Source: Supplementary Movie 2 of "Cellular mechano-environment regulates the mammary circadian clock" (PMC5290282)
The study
The authors culture primary mammary epithelial cells from PER2::Luc clock reporter mice in different surroundings, such as flat 2D dishes or soft 3D matrix, and record light output to test whether the cells' environment affects their circadian clock.

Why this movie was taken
It shows cells seeded at low density in 3D culture (stiffness given as 30 Pa), so that they can be followed individually; a companion movie shows low-density cells on 2D. The reporter is the clock protein PER2 fused to luciferase; brighter signal means more PER2::Luc light. It is bioluminescence in greyscale, single panel, from an Olympus LV200 microscope with an EM-CCD camera. One image per hour, 48 frames, printed clock 0 to 47 hour. No scale bar is visible in the frames shown. The paper does not say what the small sharp dots or the streaks are, and does not state whether these cells were synchronised before filming.

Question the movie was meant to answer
How does the PER2::Luc signal of individual cells in 3D culture behave over about two days?

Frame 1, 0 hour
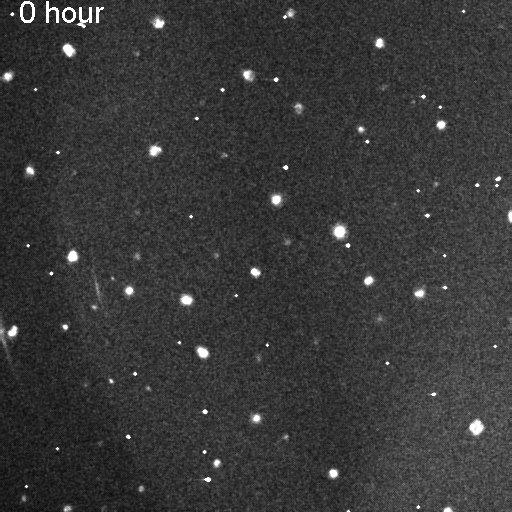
These are primary mouse mammary epithelial cells held singly or in tiny groups in a soft 3D matrix, each carrying its own circadian clock. In the mammalian clock, CLOCK and BMAL1 switch on the Per and Cry genes; PER and CRY proteins build up over hours, enter the nucleus and repress their own activators, then are phosphorylated and degraded, so the loop restarts about once a day. PER2::Luc is the clock protein itself fused to luciferase, so light follows PER2 abundance, provided luciferin, oxygen and ATP are adequate. Sparse seeding lets the experiment ask whether individual cells in a soft surrounding keep a strong daily rhythm, and whether they rise and fall together.

At 0 hour many cells already contain abundant PER2::Luc, glowing as compact, rounded, well-separated spots, while others are barely above background. This spread could reflect different clock phases, reporter levels, cell health or depth in the gel, and one time point cannot separate these. The widespread strong signal would fit many cells being near a PER2 high, but only a later fall and recovery can show that. The tiny hard-edged points are probably detector or cosmic-ray hits, so I do not count them as cells.

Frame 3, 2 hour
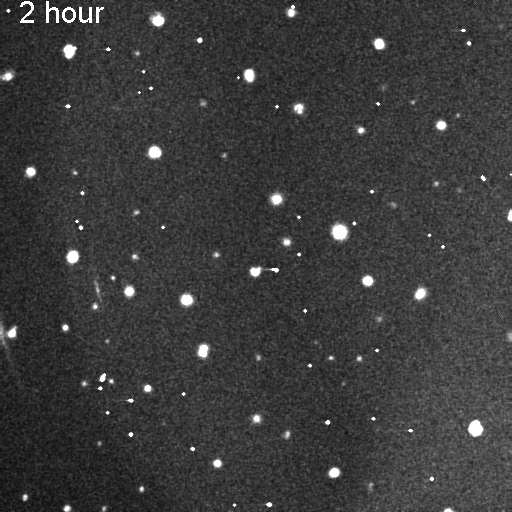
Most of the cells are accumulating PER2::Luc, so production of the fusion protein is probably outpacing its degradation, as in the rising phase of the clock loop. The rise is already visible at 1 hour and continues to 2 hours. Several cells that were barely above background now glow clearly, and cells that looked patchy at the start become solid and bright. The brightest ones spread wider mainly because their light saturates the display, so this is not evidence of growth. A few faint cells hardly change, so the response is uneven.

A shared rise in separated cells suggests similar clock phases, perhaps set by a common stimulus during plating or a medium change. Luciferin soaking into the gel or cells recovering from handling could also lift many at once. The cells were therefore probably still climbing at 0 hour rather than at their peak. The sharp points jump to new places every hour, which supports reading them as detector hits; the brief tail beside one cell is probably another, not a protrusion.

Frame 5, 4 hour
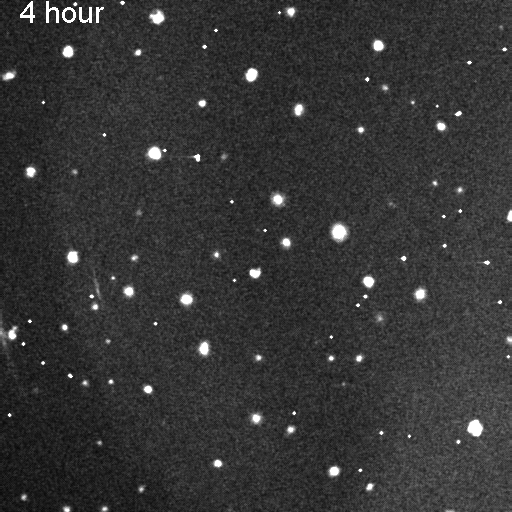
The PER2 rise continues but is now carried mainly by cells that began faint, so these cells are probably still making the protein faster than they degrade it. Several near-background cells become compact bright sources step by step through 3 and 4 hours, too steadily for frame-to-frame flicker. A minority go the other way or hardly change: one faint cell left of centre dims over the two hours, and some neighbours stay weak.

The strongest cells look steady, but their light saturates the display, so they may still be rising or may have levelled off. Late-brightening cells could lag in clock phase, or simply have crossed the visible threshold later because they hold less reporter or lie deeper. Continued luciferin entry also remains possible, although the dimming cell shows that not every cell follows one common rise.

Most cells stay rounded and nearly in place, so their signals can be followed individually. The tail beside one cell is gone by 3 hours, as expected for a detector hit.

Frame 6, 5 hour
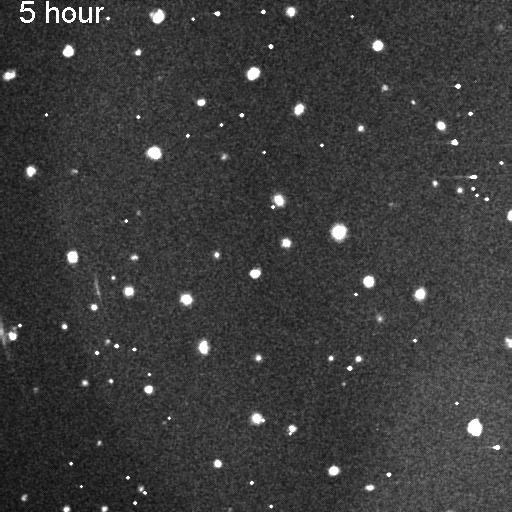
The cells largely hold their PER2::Luc level over this hour, so synthesis and loss of the fusion protein are probably closer to balance than during the earlier climb. Nearly every cell seen at 4 hours reappears at similar brightness, and no further group emerges from the background. That could be the shoulder before a PER2 peak, but one hour is short against a daily cycle, and the saturated cells could still be changing unseen. Luciferin supply reaching a steady level would also flatten the light.

A few weak cells look slightly dimmer, including the one left of centre that was already fading and another faint one right of centre. Changes this small are near the noise, so they do not yet show that PER2 is falling. The cells remain rounded and almost stationary, with no sign of spreading or division that could account for their light levels.

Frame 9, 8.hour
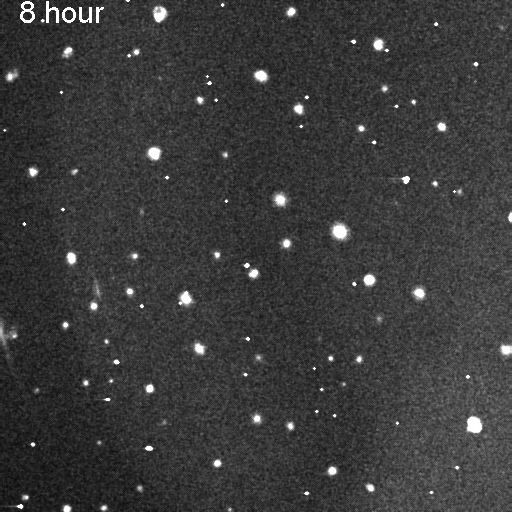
PER2::Luc is now falling in more than half of the cells, so in those loss of the protein probably exceeds synthesis, while a minority holds or still climbs. One cell near the left edge fades steadily from bright to faint between 5 and 8 hours. Another near the top left goes from solid to patchy, and several in the lower half and at the right also dim. A few weak cells, some in the upper half, become slightly brighter and more compact. The most saturated cells cannot be judged.

Opposite trends among separated cells argue against luciferin supply as the sole cause. Clocks passing their PER2 peak at different times would fit, with PER2 being phosphorylated and degraded first in the early cells. Failing health or drift out of focus could also dim individual cells, and only a later recovery would support a rhythm.

One bright cell in the upper middle shifts by about half its apparent width while its neighbours barely move, suggesting its own movement or local gel slippage.

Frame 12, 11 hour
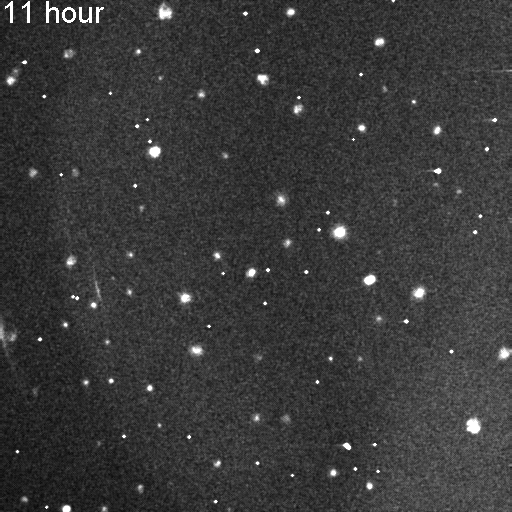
The falling phase has now spread to most of the cells, so PER2::Luc is probably being lost faster than it is made across much of the population. The decline proceeds hour by hour: the central cell and its neighbour just below fade steadily, a cell in the upper middle goes from solid to patchy, and several weak cells at the right almost reach background. Even the brightest central cell shrinks in apparent width, meaning less light rather than a smaller cell. The divergence at 8 hours now looks more like the early edge of a broadly shared fall.

In other cells, PER-CRY repression cuts new Per2 transcription while casein kinase 1 marks PER2 for degradation, which would fit this pace. A few cells, including one in the upper right, hold their level, perhaps because their clocks run later. Their persistence argues against uniform luciferin depletion, though uneven supply or declining health remains possible until signals recover.

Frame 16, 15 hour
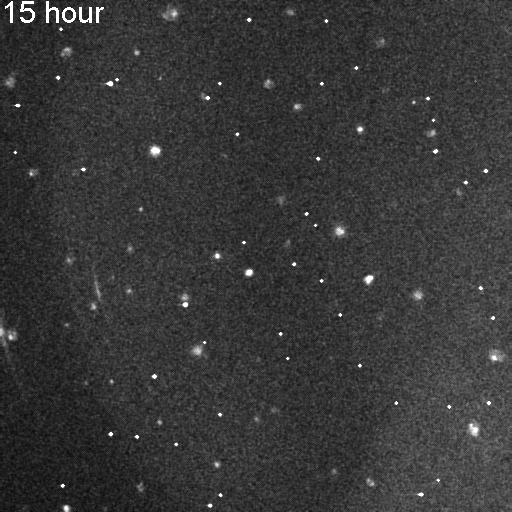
Most cells are now well down the falling limb of the PER2 cycle, with degradation probably still outpacing new synthesis. The loss is gradual over four hours: cells across the upper half go from solid spots to faint patches, and several weak ones nearly merge with background. The brightest central cell drops out of saturation mainly after 13 hours, so its decline can now be read directly. Upper-right cells that were still bright at 11 hours have dimmed too, so they were probably late in phase rather than non-rhythmic.

A few cells resist, including a bright one in the upper left and two small ones near the centre, perhaps through later phase or higher reporter level. One cell at the left edge brightens by 14 to 15 hours, possibly an early-phase cell starting to recover. Its rise argues against luciferin exhaustion or general death as the whole explanation, but one cell cannot establish a rhythm.

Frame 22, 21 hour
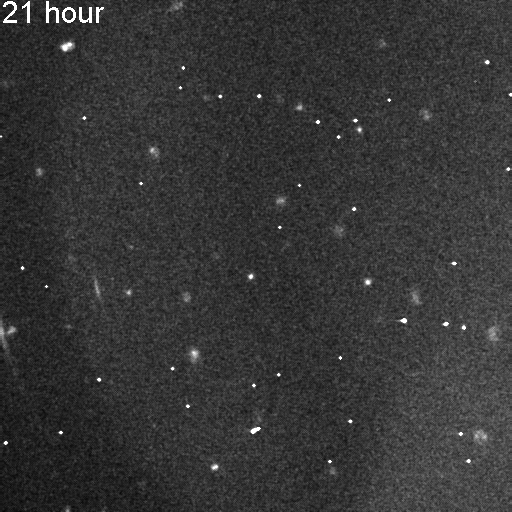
Most cells are now at or just past the PER2 trough: across the field they fade gradually to dim patches or background, reaching their lowest combined light at about 19 to 20 hours, as expected if clearance has removed most of the pool before new synthesis takes over. The late holdouts follow, including the bright upper-left cell and the two small central ones, one of which nearly disappears, so delayed phase explains them better than a fixed high level.

A few cells have turned upward. The cell near the top-left corner climbs steadily from a faint patch at 15 hours to a bright, two-lobed source, perhaps two adjoining cells. One near the bottom and a weak one near the centre also strengthen. In these cells repression has probably lifted, letting CLOCK-BMAL1 restart Per2 transcription. They show that luciferin and ATP remain sufficient at least locally. The left-edge cell held its gain only to about 17 hours, dipped by 19 and then climbs again, so its earlier rise was not a simple recovery and its timing stays unclear.

Several right-hand cells shift in different directions, suggesting migration or local gel deformation rather than uniform drift.

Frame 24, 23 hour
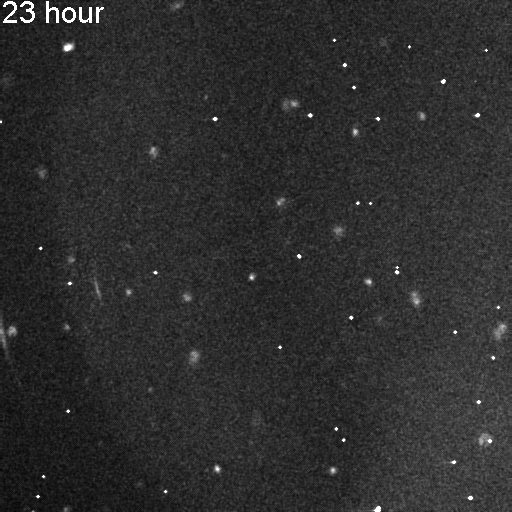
More cells are now passing their PER2 trough and starting to rebuild PER2::Luc, probably because PER-CRY repression has weakened enough for CLOCK-BMAL1 to restart Per2 transcription. A cell near the bottom, right of centre, goes from a dim patch to a compact source, roughly doubling its light through 22 and 23 hours. The large right-of-centre cell and one near the right edge also strengthen, and two near-background cells on the left become visible. Recovery about a day after the initial rise fits a circadian cycle, and its spread across the field makes permanent decline or luciferin exhaustion less likely.

The clocks are not in step, however. The small bright cell right of centre and the central one show no upturn, as expected of later phases, while the top-left source stays bright. The bottom cell that was recovering at 21 hours holds its level; it looks weaker only because the whole image is displayed dimmer at 23 hours.

In the upper middle, two neighbouring cells draw nearly together, by migration or local gel movement.

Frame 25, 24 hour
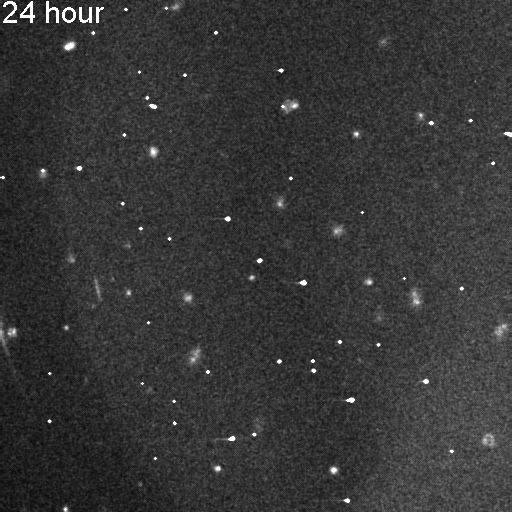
More cells are moving onto the rising limb of a second PER2 cycle, with new PER2::Luc probably beginning to outpace its degradation. The clearest case is the cell near the bottom, right of centre, which continues the climb seen at 22 and 23 hours and is now bright and solid. An upper-left cell goes from patchy to compact and bright, the upper-middle pair strengthens, and very faint cells near the top right and right of centre stand out slightly more. One hour is too short to confirm these newer upturns.

The phases remain spread: the small central cell still dims, its neighbour right of centre roughly holds, and the top-left source stays bright. Such mixed behaviour fits separate clocks better than a field-wide change in luciferin supply.

Sharp detector hits are unusually numerous and overlap the left-hand cell and the upper-middle pair. The left-hand cell's apparent brightening is therefore not counted as PER2 recovery, whereas the pair's own broader patches still gain once the hits are set aside.

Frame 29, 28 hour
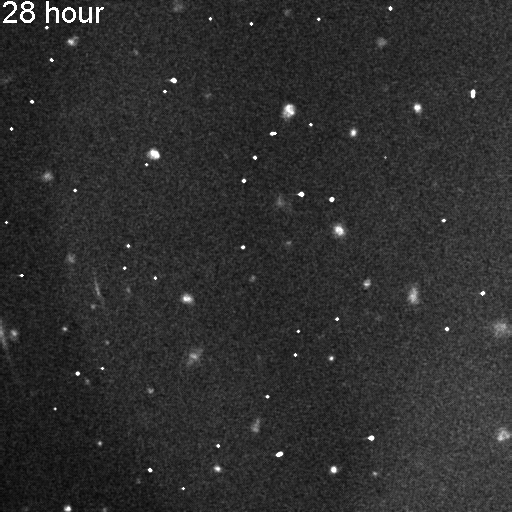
A second PER2 rise is now well established across much of the population, where new synthesis has probably outpaced degradation for several hours; the cells together give about a third more light than at 24 hours. The upper-right cell climbs from a faint patch at 24 hours to a bright source by 26 to 27 hours, and the cell right of centre, the upper-left cell, the cell left of centre and the upper-middle pair also strengthen. These cells fell earlier and have now recovered, which supports a rhythm rather than a one-way loss of light or health.

Other cells are moving the opposite way. The top-left source, which rose before most others, fades from solid to patchy, so its clock has probably passed its second PER2 peak, and the cell near the bottom, right of centre, crests at 25 to 26 hours and slips back. The small central cell and the weak cell above it decline, while the small neighbour to the right holds. Separated cells are therefore spread in phase, though some faders could be weakening or moving out of focus.

The upper-middle pair now looks like one compact source; approach or overlap in depth could explain this. A lower-right cell also shifts outward, by migration or gel movement.

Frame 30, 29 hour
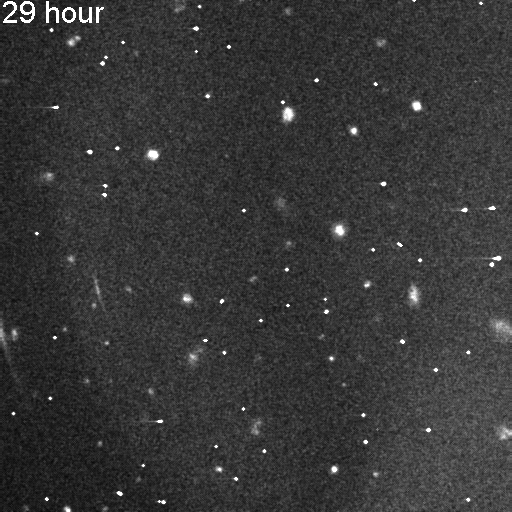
The cells on the second PER2 rise are reaching a plateau, so synthesis and degradation of PER2::Luc are probably near balance in many of them. The upper-right cell still gains, but its smaller neighbour, the cell right of centre and the upper-left cell stay close to their 28-hour level; most of the apparent extra brightness here comes from a return to a brighter display setting. The steady large cells keep saturated cores, which could hide small changes.

Some cells have already turned down. The cell left of centre loses about a fifth of its light and a small one near the bottom also weakens, so PER2 clearance probably exceeds synthesis there, while the very faint cells near the centre remain low. This keeps the picture of clocks spread in phase rather than a field-wide gain in luciferin.

The top-left source stays below its earlier peak and now separates into two lobes, consistent with two adjoining cells, though one patchy cell remains possible.

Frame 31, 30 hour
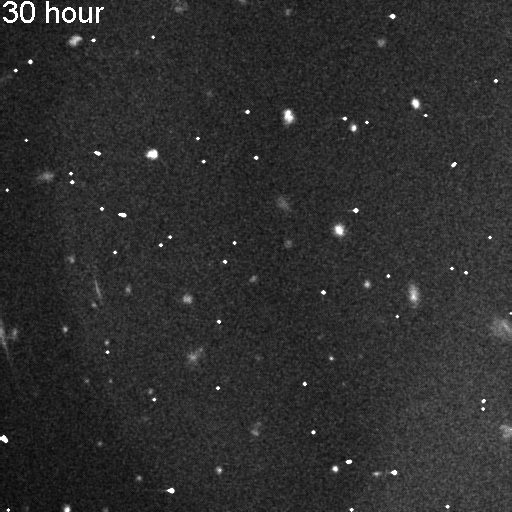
The cells on the second PER2 rise now mostly hold their level, so synthesis and degradation of PER2::Luc are probably close to balance in them. The cell right of centre and the upper-left cell keep their bright cores. The upper-right cell and its smaller neighbour look slightly narrower, but the image is displayed dimmer at this hour and their light falls by no more than about a tenth. This could be the approach to the end of a second peak, but one hour cannot separate that from noise.

Clear opposite changes persist elsewhere. The cell left of centre loses another fifth of its light, which supports a real decline, and the cell near the bottom, right of centre, also falls. Two weak cells farther left stand out more despite the dimmer display, perhaps starting a later rise.

The top-left source brightens by nearly half as its two lobes close up, so its lobes probably overlap or refocus rather than belong to a steadily fading cell; one hour does not make this a new PER2 rise. The upper-right pair shifts slightly upward while the cell right of centre stays put, suggesting local gel movement or migration.

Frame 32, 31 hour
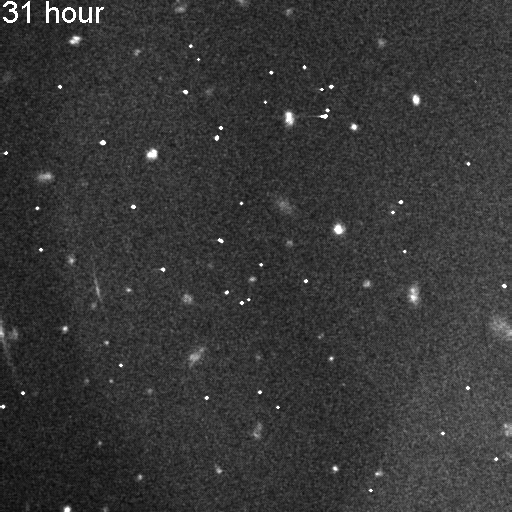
Several cells on the second PER2 rise are starting to slip from their high level, so PER2::Luc degradation is probably beginning to exceed synthesis in them. The upper-right cell loses about a fifth of its light and the cell near the bottom, right of centre, about a third; their solid look here reflects a return to a brighter display. The upper-left and upper-middle sources and the cell right of centre ease by only about a tenth and keep saturated cores, so their turning points are still uncertain.

Phase spread persists among the weaker cells. The cell left of centre dims for another hour, which strengthens the case for a real decline, with PER2 clearance probably outpacing synthesis, though loss of focus could contribute. The weak cells farther left hold or slightly extend their gains, and a very faint cell near the top left roughly doubles; these may be later-phase clocks starting to rise.

The upper-right cell shifts upward again while its smaller neighbour barely moves, which favours its own migration or very local gel movement.

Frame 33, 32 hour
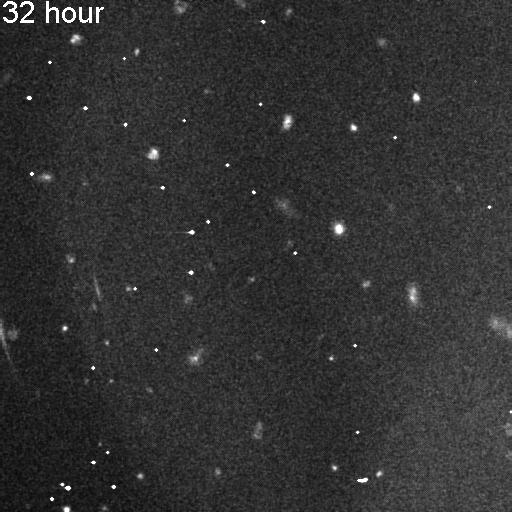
At least one source on the second PER2 rise is now turning over: the upper-middle source loses about a third of its light in this hour and becomes patchy, with PER2::Luc degradation probably exceeding synthesis there. The upper-left cell also looks patchier, but the image is displayed dimmer at this hour and its light barely changes, so its own turnover is not yet shown. As saturation can hide an earlier decline, the true peaks may have come sooner.

The cell right of centre stays saturated and the upper-right cell and its smaller neighbour hold steady, so any fall is not shared by all. The cell left of centre dims for another hour, and nearby weak cells also fade, while the very faint cell near the top left holds its gain. This mix still fits clocks spread in phase better than falling luciferin supply, although small focus changes could contribute.

The upper-right cell shifts slightly upward again while its neighbour stays put, extending that local movement.

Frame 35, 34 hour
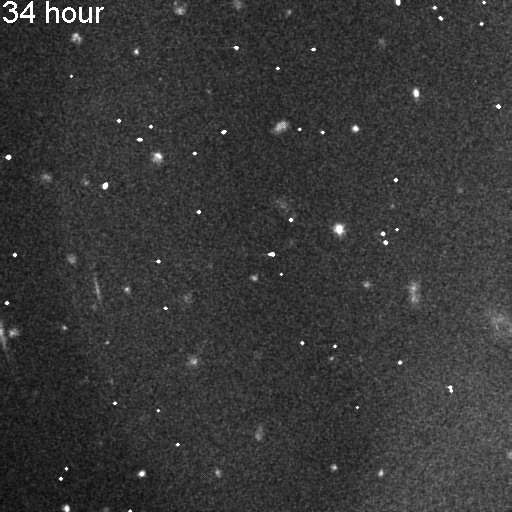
Several cells have now turned down after the second PER2 rise, with clearance of PER2::Luc probably outpacing synthesis. The upper-middle source keeps fading through 33 and 34 hours, and the upper-left cell now joins it, losing nearly a third of its light and keeping only a small bright core. The elongated source at the right, its far-right neighbour and a left-hand cell also dim stepwise.

Other cells are climbing, probably as CLOCK-BMAL1 renews Per2 transcription. A lower-left cell is much brighter by 33 hours and stays so, while two small weak cells, one just left of centre and one farther left, strengthen at each hour. The upper-right pair and the cell right of centre stay bright. Opposite slopes in separated cells again favour spread phases over a shared luciferin change.

The upper-middle source also swings from upright to nearly horizontal while shifting left, and the upper-left cell moves the other way. The pair may be turning around each other, or the gel may be deforming locally; a focus change could contribute to their dimming.

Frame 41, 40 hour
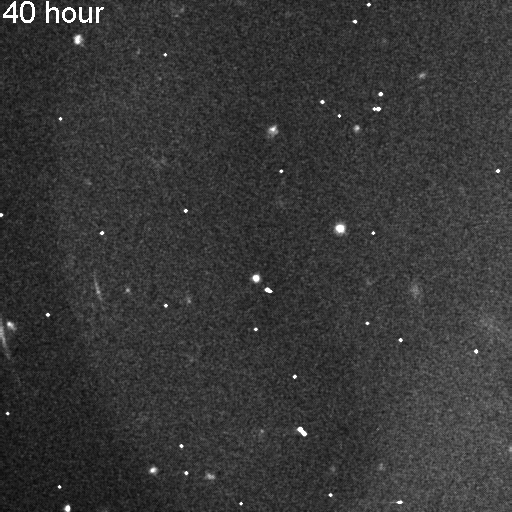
A second PER2 decline now dominates, with clearance of PER2::Luc probably outpacing synthesis in most cells. The upper-left cell and one in the lower left fade stepwise almost to background, the elongated right-hand source and two cells near the bottom also dim, and the upper-right cell and its smaller neighbour follow later.

The small cell just left of centre does the opposite, climbing from faint at 34 hours to saturated by 40. It is probably the late-phase central cell that was still bright at 15 hours, so a new high roughly a day later fits a delayed circadian cycle. The cell right of centre stays saturated and a left-edge cell strengthens, arguing against general luciferin loss. The top-left source brightens only in the last hour, so it is unconfirmed.

The upper-middle source regains a bright core as it becomes compact, so its dimming at 34 hours may partly have been focus or rearrangement rather than PER2 loss. Two lower-left cells draw toward each other while the upper-right cell keeps moving upward, by migration or local gel deformation.

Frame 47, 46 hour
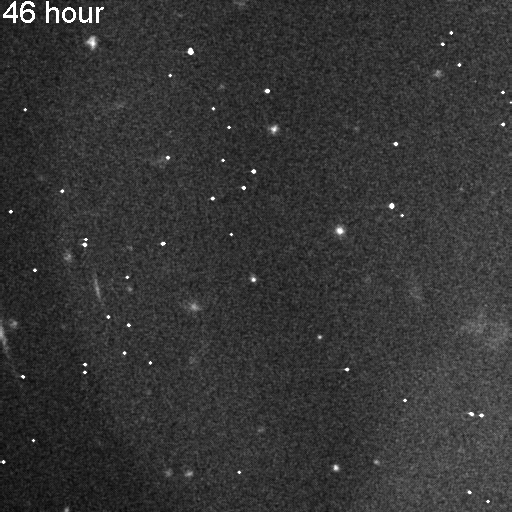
The late-phase cells now pass their second PER2 peak, while a few earlier ones start a third rise. The small cell just left of centre and the one right of centre shrink stepwise from saturated sources to small cores, probably as PER2::Luc clearance outpaces synthesis. The left-edge cell also fades, so its gain at 40 hours was short-lived, and the smaller upper-right neighbour nearly disappears.

In contrast, the cell near the bottom, right of centre, strengthens from about 43 hours and is clearly visible again by 46. It is probably the cell that climbed at 22 to 24 hours, so renewed Per2 transcription roughly a day later fits a circadian cycle. Weak cells left of centre also strengthen, and the upper-middle source dims to 42 hours and then recovers. The top-left source slips back through 41 to 45 hours and regains light only at 46, so the rise at 40 is not confirmed as a lasting one. These opposite slopes argue against falling luciferin alone.

A faint point right of centre persists and brightens at 45 and 46 hours, unlike passing detector hits; it may be an emerging cell, although it is nearly as narrow as a hit. The two lower-left cells keep approaching each other as they dim, by migration or gel deformation.

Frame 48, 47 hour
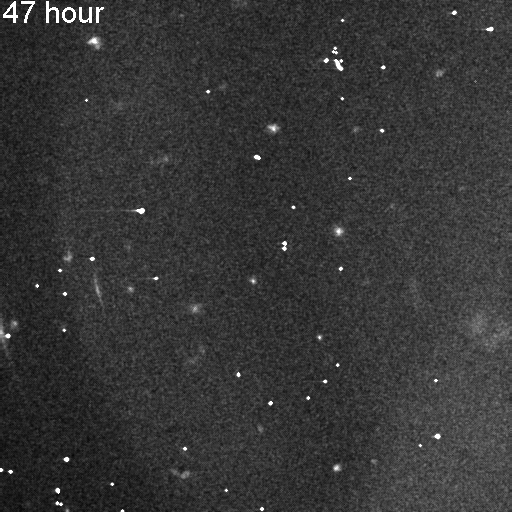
The late-phase cells keep falling, with PER2::Luc clearance probably still outpacing synthesis: the small cell just left of centre and the one right of centre both lose core brightness, extending their decline. The top-left source, the upper-middle source and the cell near the bottom, right of centre, hold roughly steady, so the third rise gains no clear support from this hour. Two weak cells, in the upper right half and left of centre, stand out slightly more, but within flicker.

The faint point right of centre persists for a third hour, making a cell more likely than a passing detector hit. The two lower-left cells now nearly touch, by migration or gel deformation.

Over two days, many separated cells rose, fell and rose again about a day apart, with phases increasingly spread. This fits self-sustained clocks that are weakly coupled or uncoupled. Later signals are generally dimmer, through damping, declining health or luciferin loss, which this movie cannot separate.

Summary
Each mammary cell carries a feedback clock. CLOCK-BMAL1 drives Per2 transcription, PER2 accumulates and with CRY represses its own production, then is degraded. PER2::Luc light follows that pool. Sparse cells in soft gel began mostly bright (0 hour) and brightened together to about 4 hours, perhaps through a phase shared at plating or set by the medium change, which resets hepatocyte clocks in other work (PMC3911982); luciferin entry could contribute. More than half fell by 8 hours and nearly all by 15, reaching a combined low at 19 to 20. They recovered at different times: the top-left source was bright by 21 hours and the cell near the bottom, right of centre, by 24, while the cell right of centre, still dim at 24, was saturated by 32. Combined light crested again at about 27 to 28 hours, at less than 40% of the first high. A second decline dominated by 40 hours, as the small cell just left of centre reached a late high, and combined light was lowest at 43 to 45. By 47 hours the bottom cell was rising again in a dimmer field. Opposite slopes make luciferin supply alone an unlikely cause.

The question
Individual cells in 3D show repeated, roughly daily rises and falls of PER2::Luc, broadly together at first and then spread in phase. In 23 cells with a clear second cycle, the two falls were a median of about 23.5 hours apart, and their timing spread (standard deviation) grew from about 2.4 to 4.2 hours. The clearest pair is the bottom cell (bright at 0 and 24, faint at 32, recovering at 47 hours) and the cell right of centre (bright at 0 and 11, dim at 24, bright at 32, fading by 47). The movie answers the question partly. Rhythm in many cells is clear, but two days give about two cycles, saturation hides peak times and heights, and many cells fade, move or leave focus. It cannot show that the 3D surroundings strengthen the clock. The sparse 2D companion, whose cells are dim and often elongated, also rises and falls about daily as a group, with lows near 13 and 39 hours and a high near 26, so rhythm itself is not unique to 3D. Photon-counting work from the same group reports several-fold stronger rhythms in soft 3D than on stiff 2D (PMC5897718); testing that here needs unsaturated single-cell traces on one intensity scale.

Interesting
First, cells may differ in period. The bottom cell's two falls were about 20 to 21 hours apart, whereas those of the cell right of centre and the small cell just left of centre were about 29 to 30 hours apart. Unequal periods could drive the dephasing, though saturation and noisy cycles blur these values. Confidence is moderate; unsaturated recordings over five days or more would test it.

Second, cells approach one another. The upper-middle pair closed a gap of about three cell widths between 15 and 24 hours, became one compact source by 28 and later changed orientation, and two lower-left cells nearly touched by 47. Other cells hardly moved, so this is not drift of the whole field. It could be active attraction through the gel, or early cluster assembly. Confidence is moderate for the approach and low for its cause; embedded beads, a membrane label and myosin inhibition would separate migration from gel deformation.

Third, the lower-right source looks like a ring from about 20 to 26 hours, and a far-right source is broad and diffuse from the mid-thirties. The dense 3D companion contains larger ring-like spheres, so the ring could be a small cell cluster; the spread could be outgrowth or defocus. Confidence is low; confocal stacks with nuclear and polarity markers would tell.

